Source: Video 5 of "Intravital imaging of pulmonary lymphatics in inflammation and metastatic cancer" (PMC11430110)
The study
The authors use a small suction-stabilised window to film collecting lymphatics and the tissue cuffs around pulmonary veins in the lungs of living, anaesthetised, mechanically ventilated mice, and study lymph flow and leukocyte traffic.

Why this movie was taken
It compares mice with and without the chemokine receptor Ccr7, about one day after lung inflammation was induced with bacterial lipopolysaccharide (LPS) given into the airways. Labels identify Ccr7+/+ (wild-type) + LPS in the first frame and Ccr7-/- (knockout) + LPS in the last; the genotypes appear to be shown one after the other. All mice carry the Rosa26 mTmG reporter, so cell membranes of all cell types are red; there is no lymphatic-specific or leukocyte-specific marker. The imaged region contains a collecting lymphatic running along a pulmonary vein, which has a cardiac muscle sheath; these are not labelled in the frames. Scale bar 50 µm, with different magnification in the two parts. The printed clock reads 0:00:00 at the start and 0:02:00 at the end (probably h:mm:ss); it may restart between parts.

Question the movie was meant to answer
Does Ccr7 genotype affect leukocyte flow within lung lymphatics after LPS, and if so how?

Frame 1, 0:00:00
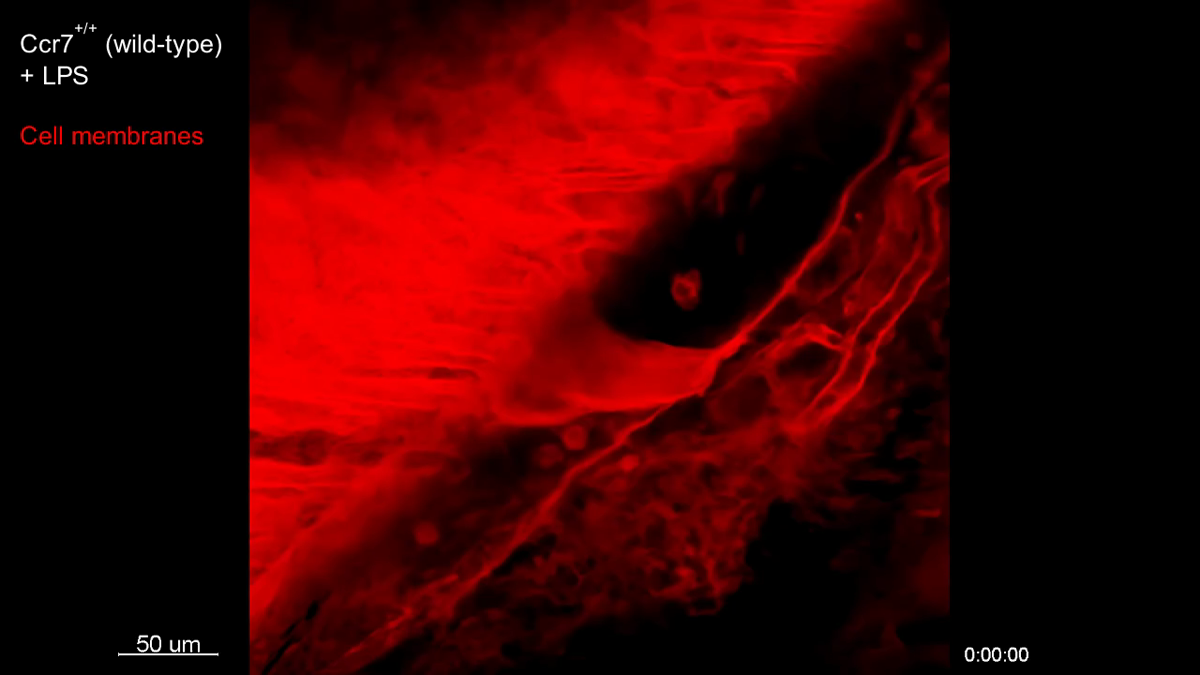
Lung collecting lymphatics return interstitial fluid and emigrating leukocytes to the draining lymph nodes. In mice these vessels are thought to lack much smooth muscle, so movement of the surrounding tissue probably helps drive lymph past one-way valves; breathing is the usual candidate, although a companion movie of this study labels flow and valve movement after LPS as not dependent on ventilation. Here, the probable collector is the dark, thin-walled channel between the finely striated tissue, most likely the cardiac muscle sheath of the pulmonary vein, and the looser, lacy lung tissue on the other side. A curved membrane fold crosses the channel and divides its lumen, probably a valve, although a single still cannot show it opening or which way lymph flows.

About a day after LPS, this wild-type vessel already carries cells. One irregularly outlined cell, roughly 15 µm across, lies in the dark lumen on one side of the fold, and a few rounder cells lie on the other. They are well spaced rather than packed. They are probably leukocytes, but mTmG labels every membrane and cannot identify their type.

In other tissues, lymphatic endothelium displays CCL21, which guides CCR7-bearing dendritic cells and T cells into lymphatics. Once inside a collector, cells are carried mainly by flow. Losing Ccr7 might therefore reduce how many cells enter more than how fast they travel, and the comparison with the knockout can test whether cell traffic falls.

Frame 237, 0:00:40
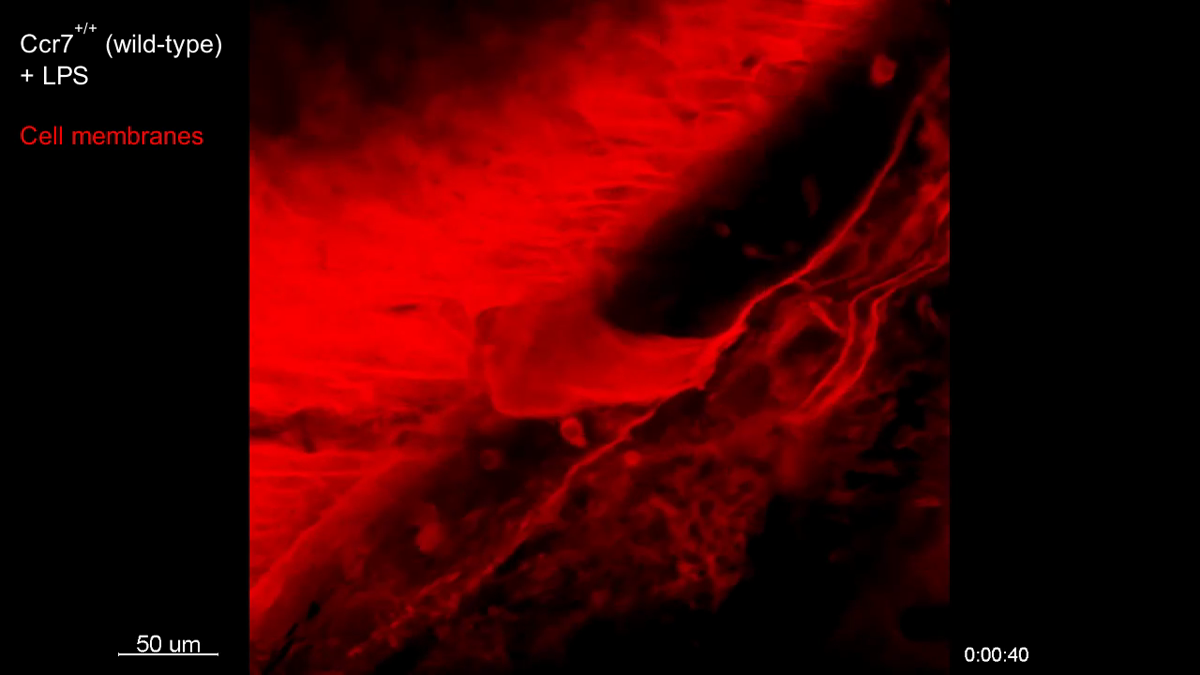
Lymph is carrying leukocytes one way through this wild-type collector, past the fold and onward. The large cell that began in the concave pocket can be followed away from the fold, covering about 140 µm in 13 s. Its average of about 11 µm/s is over a hundred times the 4–5 µm per minute of dendritic and T cells crawling through skin, and close to the 16 µm/s of a T cell rolling in a skin collector [PMC8161367]. It travels in stop-and-go fashion, hardly advancing from about 0:00:07 to 0:00:09 and then surging, so flow is probably pulsatile.

More cells follow it out of the concave side. Around 0:00:19–0:00:23 two travel together, keeping about 15 µm apart, either attached or sharing a streamline. On the convex side cells approach the fold instead: one bright cell covers about 70 µm toward it between 0:00:10 and 0:00:15. The convex side is therefore upstream and the concave side downstream, as expected if the fold is a valve cusp whose pocket faces downstream. No cell is seen crossing, so the opening probably lies outside this plane.

Some cells pause at the upstream face, including one that arrives at about 0:00:32 and is still beside it at 0:00:40. The fold and muscle shift slightly with breathing or heartbeat, but no opening or closing of the fold is visible.

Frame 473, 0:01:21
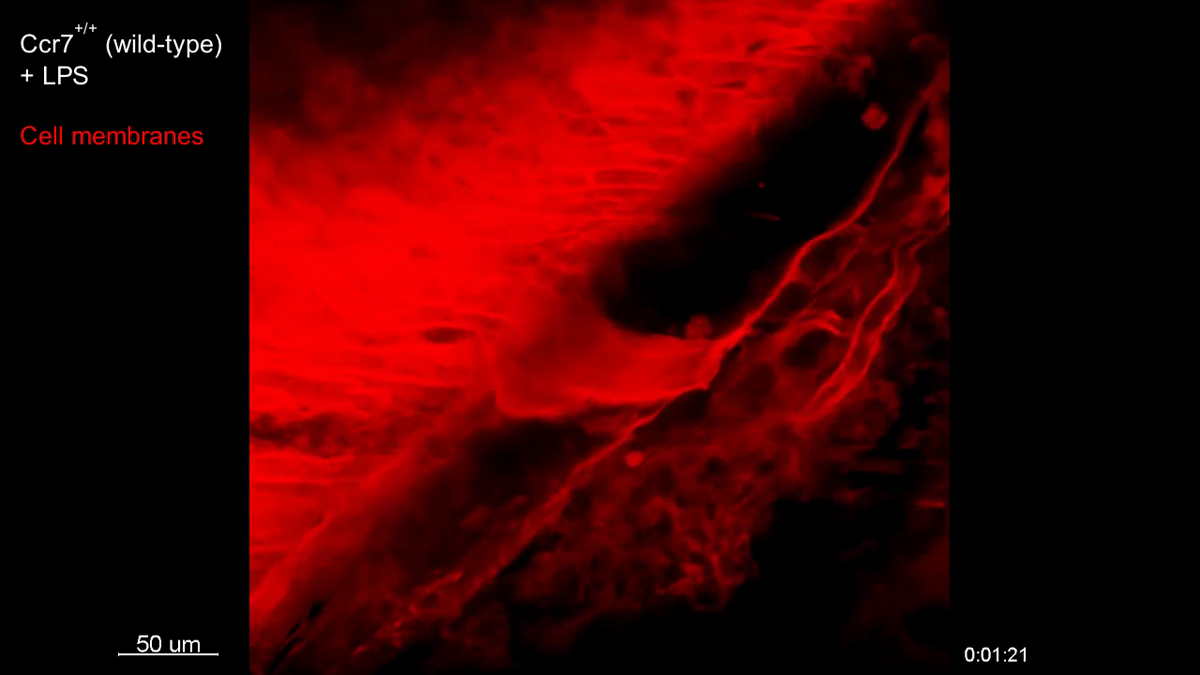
The wild-type collector keeps a steady one-way stream of cells moving downstream, while one cell becomes lodged in the valve pocket. This rounded cell appears at the concave edge of the fold at about 0:00:52. It edges along the cusp for several seconds, then stays within about 5 µm of one spot from 0:01:00 to 0:01:21 as others pass it. Lasting residence, rather than successive arrivals, explains the cell repeatedly seen there. It could be adhering to the cusp endothelium or trapped in slow, recirculating lymph; its sustained position favours adhesion but does not prove it.

Other cells leave the pocket freely. One moves from beside the fold at 0:01:16 to mid-channel by 0:01:20, about 60 µm at 12–13 µm/s, much like the earlier cells. Two profiles joined by a thin strand drift along together around 0:01:11–0:01:14, which may be a pair of touching cells or one stretched cell. A small round cell in the tissue just outside the wall stays put throughout, so tissue motion cannot explain this traffic.

Upstream of the fold, the earlier paused cells have gone by about 0:00:54, and fewer cells are visible afterwards, though several still move toward the fold. The hazier lumen there may hide more. The fold itself shows no clear opening, so how cells get past it remains out of view.

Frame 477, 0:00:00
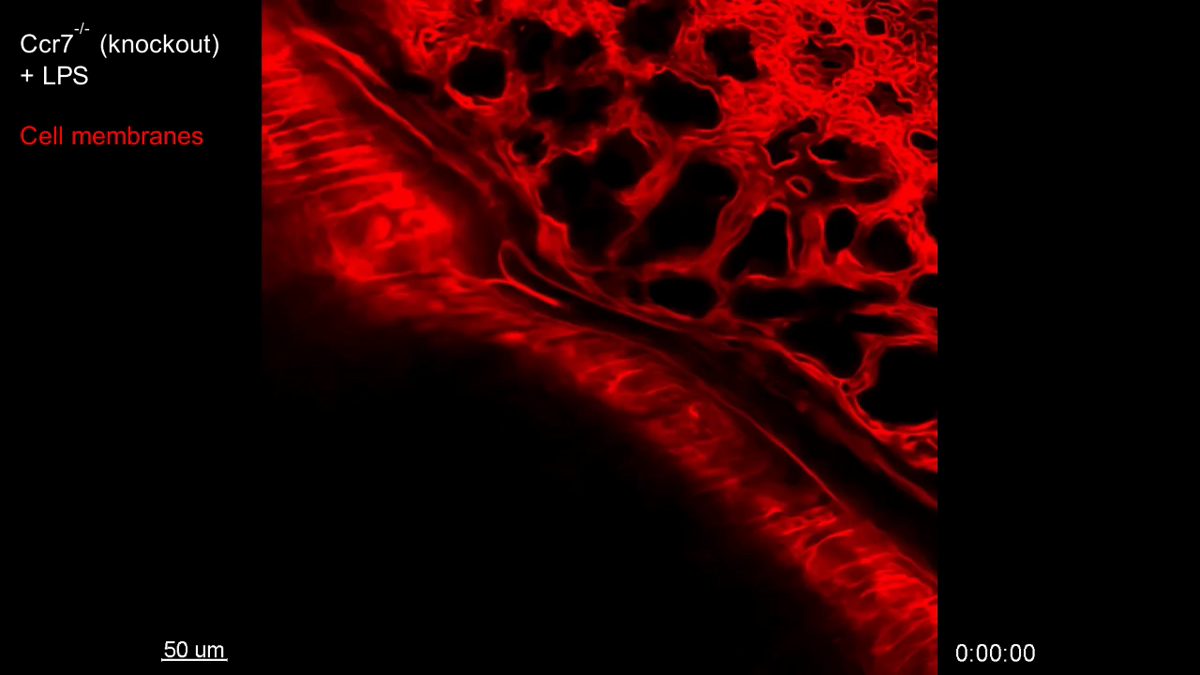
The knockout's collector opens with no clear free cell in its lumen, even though this lung also received LPS. This is a different mouse with the clock restarted, so nothing here developed from the wild-type scene. The probable collector is the narrow dark channel between the vein's striated muscle sheath and the open alveoli. A leukocyte 10-15 µm across should still be visible at this lower magnification, but none stands out in the in-focus lumen.

That fits Ccr7-deficient dendritic cells and T cells failing to enter lymphatics, as known from other tissues. Wild-type traffic was intermittent, though, so one still could simply catch a gap. The narrower lumen also samples less lymph.

A thin, hairpin-shaped membrane fold projects into the channel and is probably a valve leaflet. Its presence would suggest the drainage route is intact, but flow cannot be judged yet. Some rounded profiles lie within the muscle sheath; whether they are leukocytes or muscle cells is unclear.

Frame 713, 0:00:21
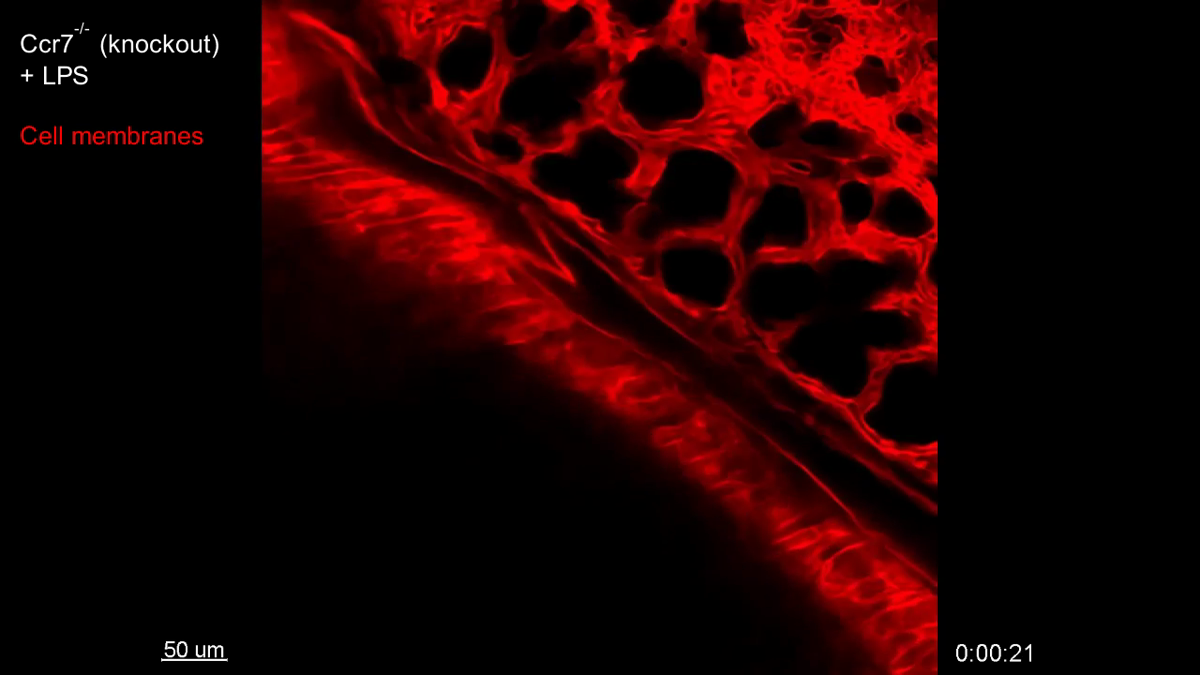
The knockout's collector is repeatedly displaced by the moving lung, yet still carries no recognisable free cell. Its lumen is empty in every view of these 21 s, whereas the wild-type vessel held moving cells over comparable intervals. A cell as large and bright as those would stand out in the in-focus lumen just beyond the valve while the tissue is still. A chance gap is therefore a weaker explanation than at the start, and reduced leukocyte entry without CCR7 a more plausible one. Still, this is one vessel with a narrower lumen, and cells outside the focal plane would be missed.

The tissue has a regular mechanical rhythm. A bulge of the muscle sheath starts at the end of the channel farthest from the valve at about 0:00:05, reaches the valve by 0:00:09 and passes beyond it, then repeats from 0:00:15 to 0:00:20. Alveoli at the same level shift with it, so this is a quick motion of the whole region, heartbeat or breath, caught at successive points of the scan rather than a travelling contraction. Neighbouring alveoli also shrink and expand about once a second in the sampled views, probably with ventilation.

Each time the motion reaches the valve, its limbs splay at the base into loops while their tips stay together, and they then return to a slim V. This splaying remains after allowing for the displacement of adjoining alveoli, so the leaflets probably do flex, although a focus shift could contribute. Lymph flow and its direction cannot be judged without cells.

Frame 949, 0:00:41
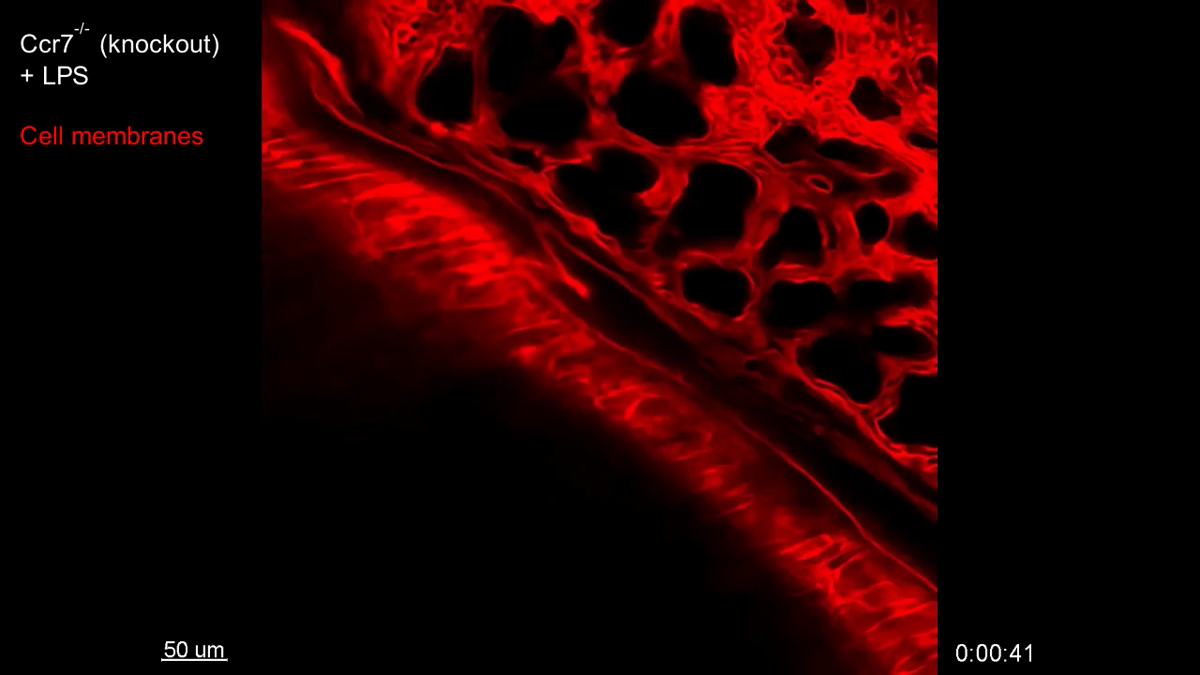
The knockout's collector still carries no recognisable free cell, extending the empty record to about 41 s despite continued movement of the vessel. Small fixed profiles only a few micrometres across are visible in the tissue strip beside its outer wall, so a leukocyte in the same plane should be detectable. This supports reduced leukocyte entry without CCR7, though one vessel and one plane cannot exclude missed cells. The small rounded profile at the outer wall at 0:00:37 is one of these fixed structures, not a cell in lymph.

The rhythmic displacement passes along the vessel twice more, reaching the valve at about 0:00:28 and 0:00:38; the bulge at 0:00:37 is the second passage on its way there. At the valve, the channel looks bent and pinched and then recovers within about 2 s, but the alveoli beside it are stretched and flattened at the same level. Most of the apparent pinch therefore reflects motion during the scan rather than the sheath squeezing lymph along.

The leaflets respond more convincingly. At 0:00:28 their limbs part at the base into rounded loops around a common stem, and they are slim again about a second later. That shape change exceeds the displacement of nearby tissue, consistent with flexible leaflets moving with pressure or wall motion. Their tips do not visibly part, and flow remains unproven.

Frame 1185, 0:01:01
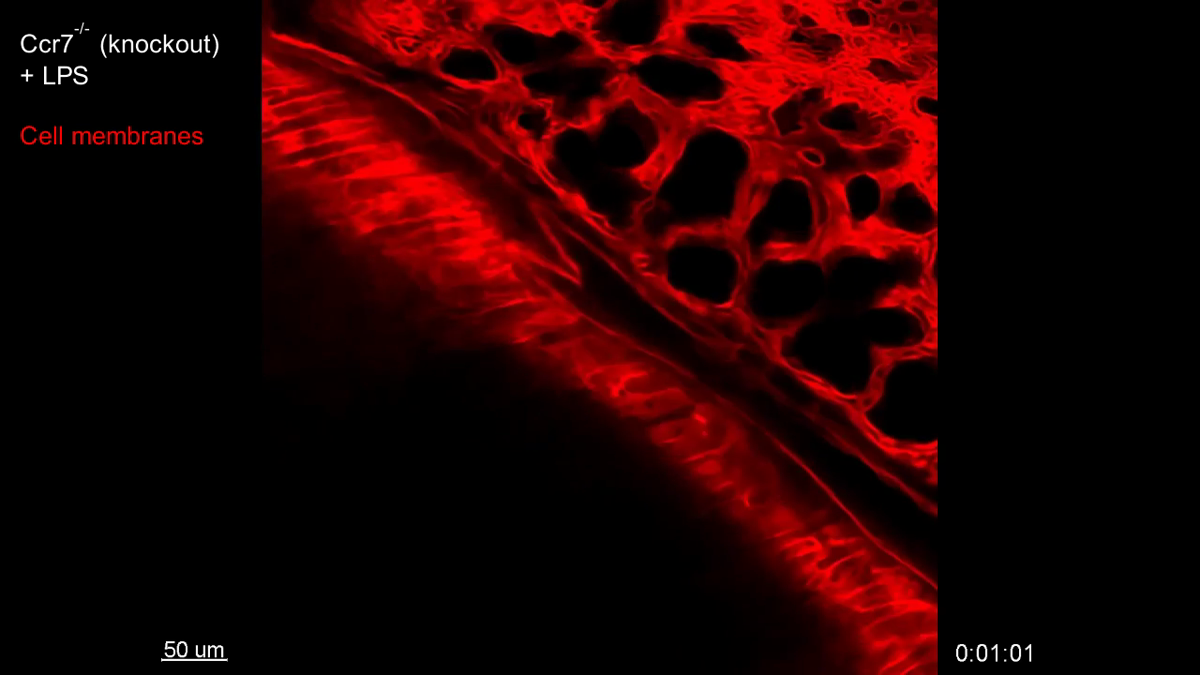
The knockout's collector keeps moving with the lung and heart but still carries no recognisable free cell, so the record is now empty for about a minute. The wild-type vessel held moving cells throughout a similar span, so this contrast increasingly favours reduced leukocyte entry without CCR7 over a chance gap. It remains one narrower vessel in one plane.

The deformation of the muscle sheath follows an orderly sequence. It begins far from the valve at about 0:00:44, reaches it at 0:00:47–0:00:48 and moves past, then starts again at the far end at about 0:00:53 and is back beside the valve by 0:00:56–0:00:57. A real wave would be crossing the field at tens of micrometres per second, far too slow for cardiac excitation, and the alveoli beside it are displaced at the same time. The likelier explanation is one brief, regular motion of heart or lung caught at a slightly different scan position each time. The alveoli themselves shrink and reopen about once a second in the sampled views throughout, probably with ventilation.

As the motion reaches the valve at 0:00:47 and 0:00:56, the two limbs separate at their bases into loops while running together as a thick stem at the tip; by 0:01:01 they form a V whose limbs meet. Seeing the same change in both passages strengthens the leaflet-pair reading, though flow remains unproven.

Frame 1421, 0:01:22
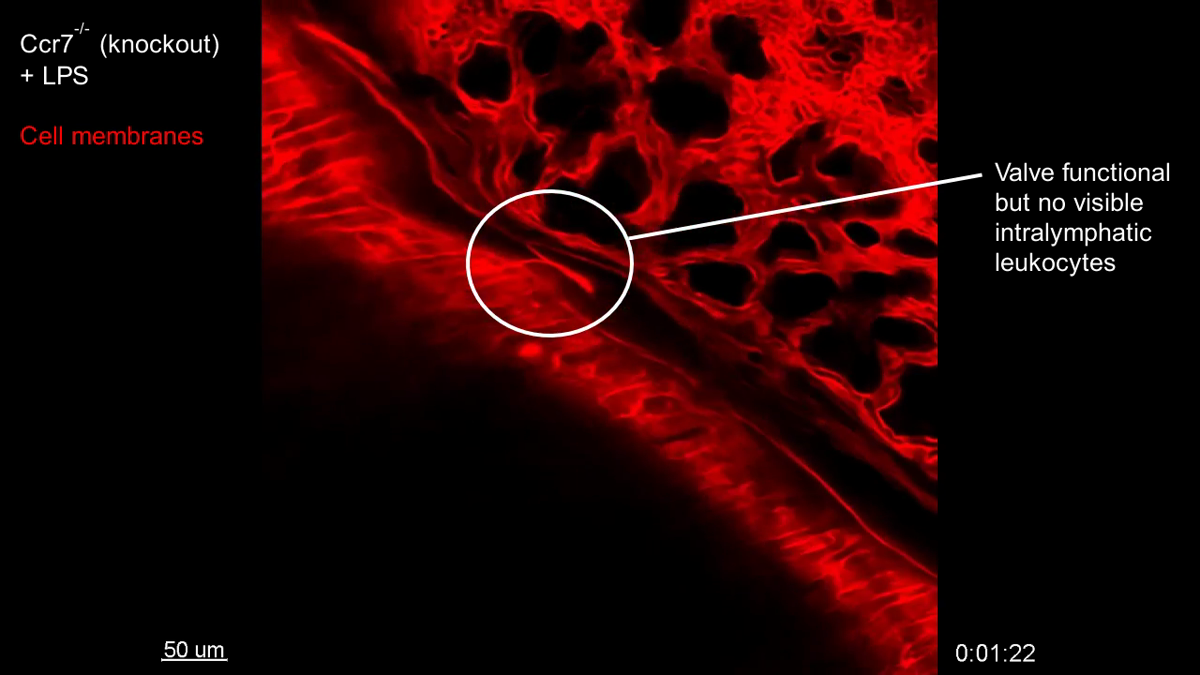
The knockout's collector keeps a mobile valve while still carrying no recognisable free cell, a record now about 80 s long. The authors mark this fold as a functional valve without visible intralymphatic leukocytes, which supports reading it as a leaflet pair. Its movement recurs with the rhythmic displacement of the region: the limbs splay into rounded loops at 0:01:08 and again at 0:01:19–0:01:20, and each time return to a slim profile within about 2 s. The vessel seems to narrow as this happens, but the neighbouring alveoli are flattened at the same level, so the narrowing is mostly tissue motion caught during the scan. The splaying is not explained that way and probably is true leaflet movement, perhaps filling of the pockets behind the leaflets, although a shift of the imaging plane could contribute.

The tips stay together in these views, so opening of a passage between them is not seen; that the valve works rests on the authors' label. The tip keeps pointing the same way along the channel. Lymphatic valves elsewhere point downstream, hinting at flow direction, but no tracer confirms it.

A preserved, mobile valve makes a missing drainage route a less likely explanation, favouring reduced leukocyte entry without CCR7. A tiny hollow ring near the outer wall is probably a small vessel, not a leukocyte in lymph.

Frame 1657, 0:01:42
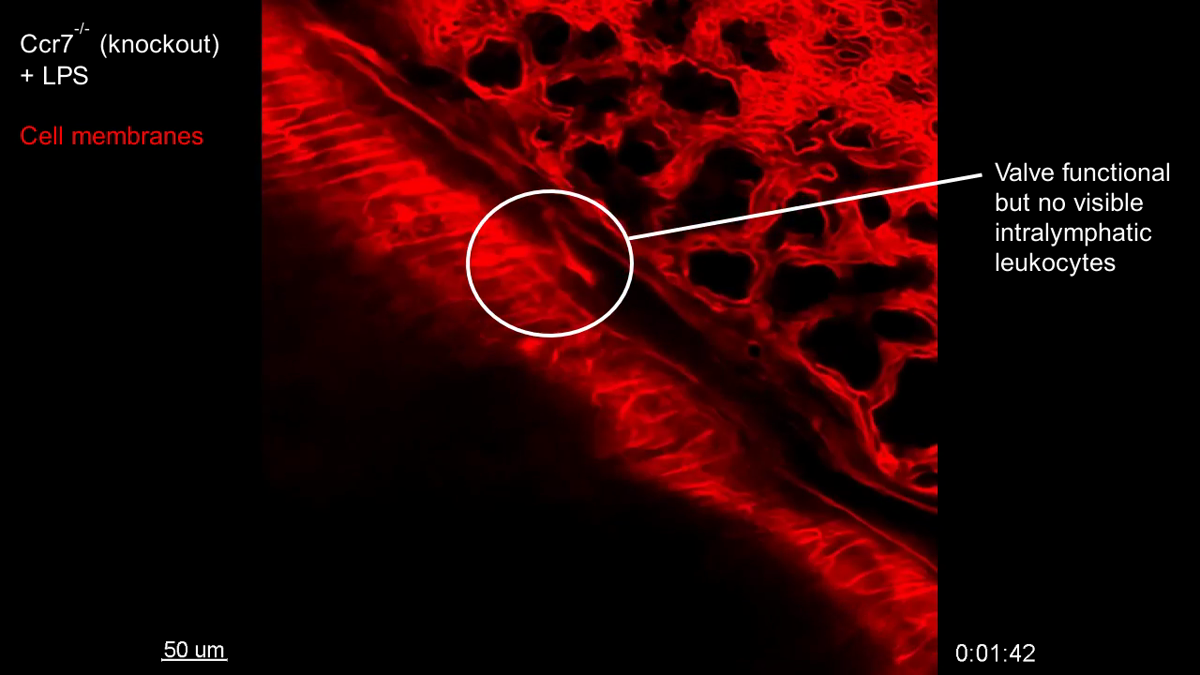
The knockout's collector goes through another cycle of displacement and recovery without a recognisable free leukocyte appearing, so its record is now empty for about 100 s. The motion enters at the far end of the channel at about 0:01:28 and reaches the valve at 0:01:31–0:01:33. There the limbs part at the base, one arching toward the muscle sheath and the other toward the outer wall, around a shared stem; by 0:01:35 they are slim again. The same change has accompanied every earlier passage, about every 10–12 s, which makes flexible leaflets moved by a repeated force more convincing than a one-off shift of focus.

The limbs remain joined at the tip, however, so a clear passage between them is not visible, and these frames show flexibility more directly than opening and closure. Joined tips with bases ballooning apart could mean the leaflets are pressed shut while lymph fills the pockets behind them, but this is a guess.

Alveoli go on shrinking and expanding about once a second in the sampled views, probably with ventilation, and another displacement is starting at the far end by 0:01:40. Mechanical forcing therefore persists while cells remain absent, which still favours reduced leukocyte entry without CCR7 over loss of movement, although lymph flow itself is unmeasured.

